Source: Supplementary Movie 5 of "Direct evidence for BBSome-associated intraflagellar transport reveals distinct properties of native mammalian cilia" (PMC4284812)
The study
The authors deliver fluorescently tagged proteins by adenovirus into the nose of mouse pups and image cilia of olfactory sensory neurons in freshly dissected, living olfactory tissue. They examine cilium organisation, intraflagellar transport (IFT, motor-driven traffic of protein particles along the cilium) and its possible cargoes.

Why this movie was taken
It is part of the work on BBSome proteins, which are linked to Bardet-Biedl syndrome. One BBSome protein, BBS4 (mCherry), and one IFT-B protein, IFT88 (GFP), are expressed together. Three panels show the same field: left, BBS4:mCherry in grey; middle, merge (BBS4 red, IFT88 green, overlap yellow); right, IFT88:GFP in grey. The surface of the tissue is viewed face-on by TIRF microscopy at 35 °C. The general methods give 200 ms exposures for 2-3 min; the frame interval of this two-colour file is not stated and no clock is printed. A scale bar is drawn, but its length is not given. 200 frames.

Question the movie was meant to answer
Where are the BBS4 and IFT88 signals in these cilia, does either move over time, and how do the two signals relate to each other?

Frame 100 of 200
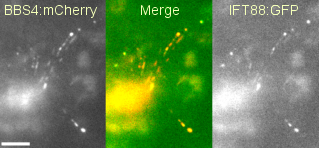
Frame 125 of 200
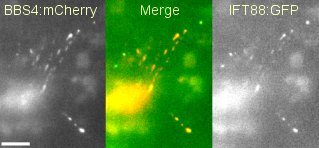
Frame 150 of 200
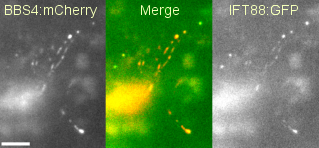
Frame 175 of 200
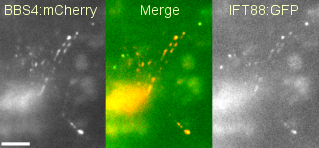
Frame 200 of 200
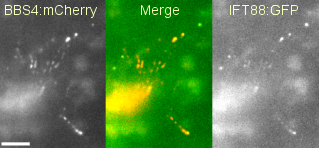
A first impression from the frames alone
Departing beads look richer in BBS4 relative to IFT88 than the tip pool they leave. Seen: from about frame 137 the end spot stays double-labelled, while the tail and beads drawing out of it toward the bend look BBS4-dominated (clearest at frames 154-182). The earlier bead leaving from about frame 110 was double-labelled, then lost IFT88 faster than BBS4 by frame 150. Tip and bead lie close together and share illumination history, so uniform bleaching should not by itself make neighbours differ. Established: the BBSome is linked to export of membrane proteins from cilia. Inference: trains may be remodelled at the tip so that returning trains carry a higher BBS4:IFT88 ratio, or shed IFT88 on the way. Main caveats: the tip spot is bright enough for display clipping to hide its true ratio, and a newly arriving particle may have a different bleaching history.

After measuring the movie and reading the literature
Late departing bead is BBS4-rich, but not a rule
In one olfactory cilium, one of two late streams leaving the tip carried more BBS4 relative to IFT88 than the tip's core, but no more than arriving particles did, so this movie does not show that trains are enriched in BBS4 at the tip.

What cannot be tested comes first: there is no tag swap, no raw data, no bleaching calibration and no second movie with this protein pair. The test that could be run, arriving against departing particles, came out against the claim.

Intraflagellar transport trains carry IFT-B proteins such as IFT88 to the tip of a cilium, are rebuilt there and return; Chlamydomonas trains split and mix at the tip. The first reader saw that after frame 137 the material leaving one tip looked richer in BBS4 than the tip, and suggested remodelling.

The colour is partly a display effect, because merge red is zero below grey 90 and full at 160. In the grey panels a difference is nevertheless there: the shaft-to-tip ratio of ratios is at most 1.07 in six of six bins through frame 137 and 1.24-1.49 in four of four after.

It does not hold as a rule for beads. Of two late departing streams, one, R3, is BBS4-rich (1.83) and one, R2, is not (1.18), against a tip amplitude ratio of about 1.5 and an integrated ratio of 1.7-2.0. Near the tip, five arriving particles gave 1.39-2.12; four departing ones gave 1.12, 1.18, 1.18 and 1.83. Three of four departing beads are thus poorer in BBS4 than every arriving one, and none is richer than the arriving range. Farther out the two overlap. These are small, roughly matched numbers from one cilium.

I correct my first version. Its arriving control was measured where that particle crossed a bright departing bead, and its mirror-image argument used arrivals running into stationary beads. With clean segments only one of three arrivals mirrors the departing trend, so a purely optical gradient is not shown.

The reader's side remark, that the earlier bead lost IFT88 faster, is confirmed: three of three departing beads with clean near and far segments rise 1.6- to 2.0-fold in BBS4:IFT88, though R3 does not. Loss of IFT88, stationary IFT88 near the tip, bleaching and focus are all untested causes.

Against my reading, the stretch touching the tip in frames 138-165 reaches about 2.5-3.3 against 1.0-1.5 earlier, with an IFT88 haze clouding its size. Over three cilia retrograde segments are about 15% higher, but -0.02 in log ratio in this cilium.

The paper reports that all IFT88 particles carry BBS4 and shows Fig. 5n; I found no ratio comparison. What remains is variation between particles, compatible with known mixing at the tip.

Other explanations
A. Tip remodelling enriches departing trains in BBS4. For: R3 and the s 9-13 tail; small pooled retrograde excess; U1 retrograde higher in frames 1-137 and U2 near the tip after 138. Against: 3 of 4 departing beads are poorer in BBS4 than all 5 arriving near the tip, 0 of 4 richer; no direction effect in this cilium (-0.02); U1 excess disappears after 138. About 8% as a general rule; a single BBS4-rich export event remains possible.

B. Departing beads lose IFT88 on the way back. For: 3 of 3 clean near/far pairs rise 1.6-2.0 fold, and arrivals do not clearly mirror it. Against: R3 does not rise; near-tip values may include stationary IFT88-rich beads; far values are dim and flank-dependent (R2b 1.47 or 2.59). About 12%.

C. Optical or focus change along the cilium. For: the same rise in 3 departing beads. Against: only 1 of 3 arriving particles mirrors it; upper cilia show no such trend (position coefficients -0.09 and 0.00 per 10 px). About 10% for the main effect.

D. GFP bleaching by age. For: drift upward and small pooled retrograde excess. Against: haze patches lose similar fractions in both colours; cannot separate R2 from R3. Contributor.

E. Clipping or misregistration alone. For: merge saturates; channel offset moves 0.43 -> 0.87 px. Against: grey clipping slight; R3 ratio is stable to background flank (1.82/1.83). About 5%.

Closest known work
Nearest opened: PMC5662288, Chlamydomonas anterograde IFT trains split and mix at the tip before forming retrograde trains. Same: the tip as a mixing pool. Different: IFT-B and motors, no BBSome ratio, alga.
PMC7963478 (opened): describes BBSome release from anterograde trains and reloading on retrograde trains at the tip; BBS5 0.69 anterograde and 0.39 retrograde particles/s. Different: frequencies, not ratio per train.
PMC5703605 (opened; abstract): IFT25 needed for BBSome export. Different: genetics.
PMC6777367 (not opened, abstract): IFT-B-BBSome interaction needed for GPR161 export.
PMC4284812 (source, opened): all IFT88 particles carry BBS4; no ratios found.
What is left as new: particle-to-particle spread in BBS4:IFT88 signal in one mammalian olfactory cilium, and a relative IFT88 fall in 3 departing beads, both uncalibrated. I found no paper measuring this ratio for arriving and departing trains in mammalian cilia; the search covered open titles and abstracts only.

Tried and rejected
- Merge hue as a ratio: rejected.
- Tip clipping as the whole explanation: rejected.
- A6 at s 21-25 as arriving control and A1-A3 as mirror image: withdrawn, crossing with R1 and stationary beads; replaced by clean segments. A5 at s 17-21 also snapped on to R1 and was dropped.
- Position-dependent optics as a common cause: not established (1 of 3 arrivals mirrors; no trend in upper cilia).
- Direction-filtered kymograph: no consistent sign over cilia and epochs.
- Automatic segments left one arriving segment after frame 137 in the lower cilium, so the late comparison uses hand lines.
- Flank dependence: several dim segments shift strongly with background side (A2 1.73/2.80, A6 1.24/1.96, R1c 1.36/2.53, R2b 1.47/2.59).
- Scale-bar registration check: uninformative.

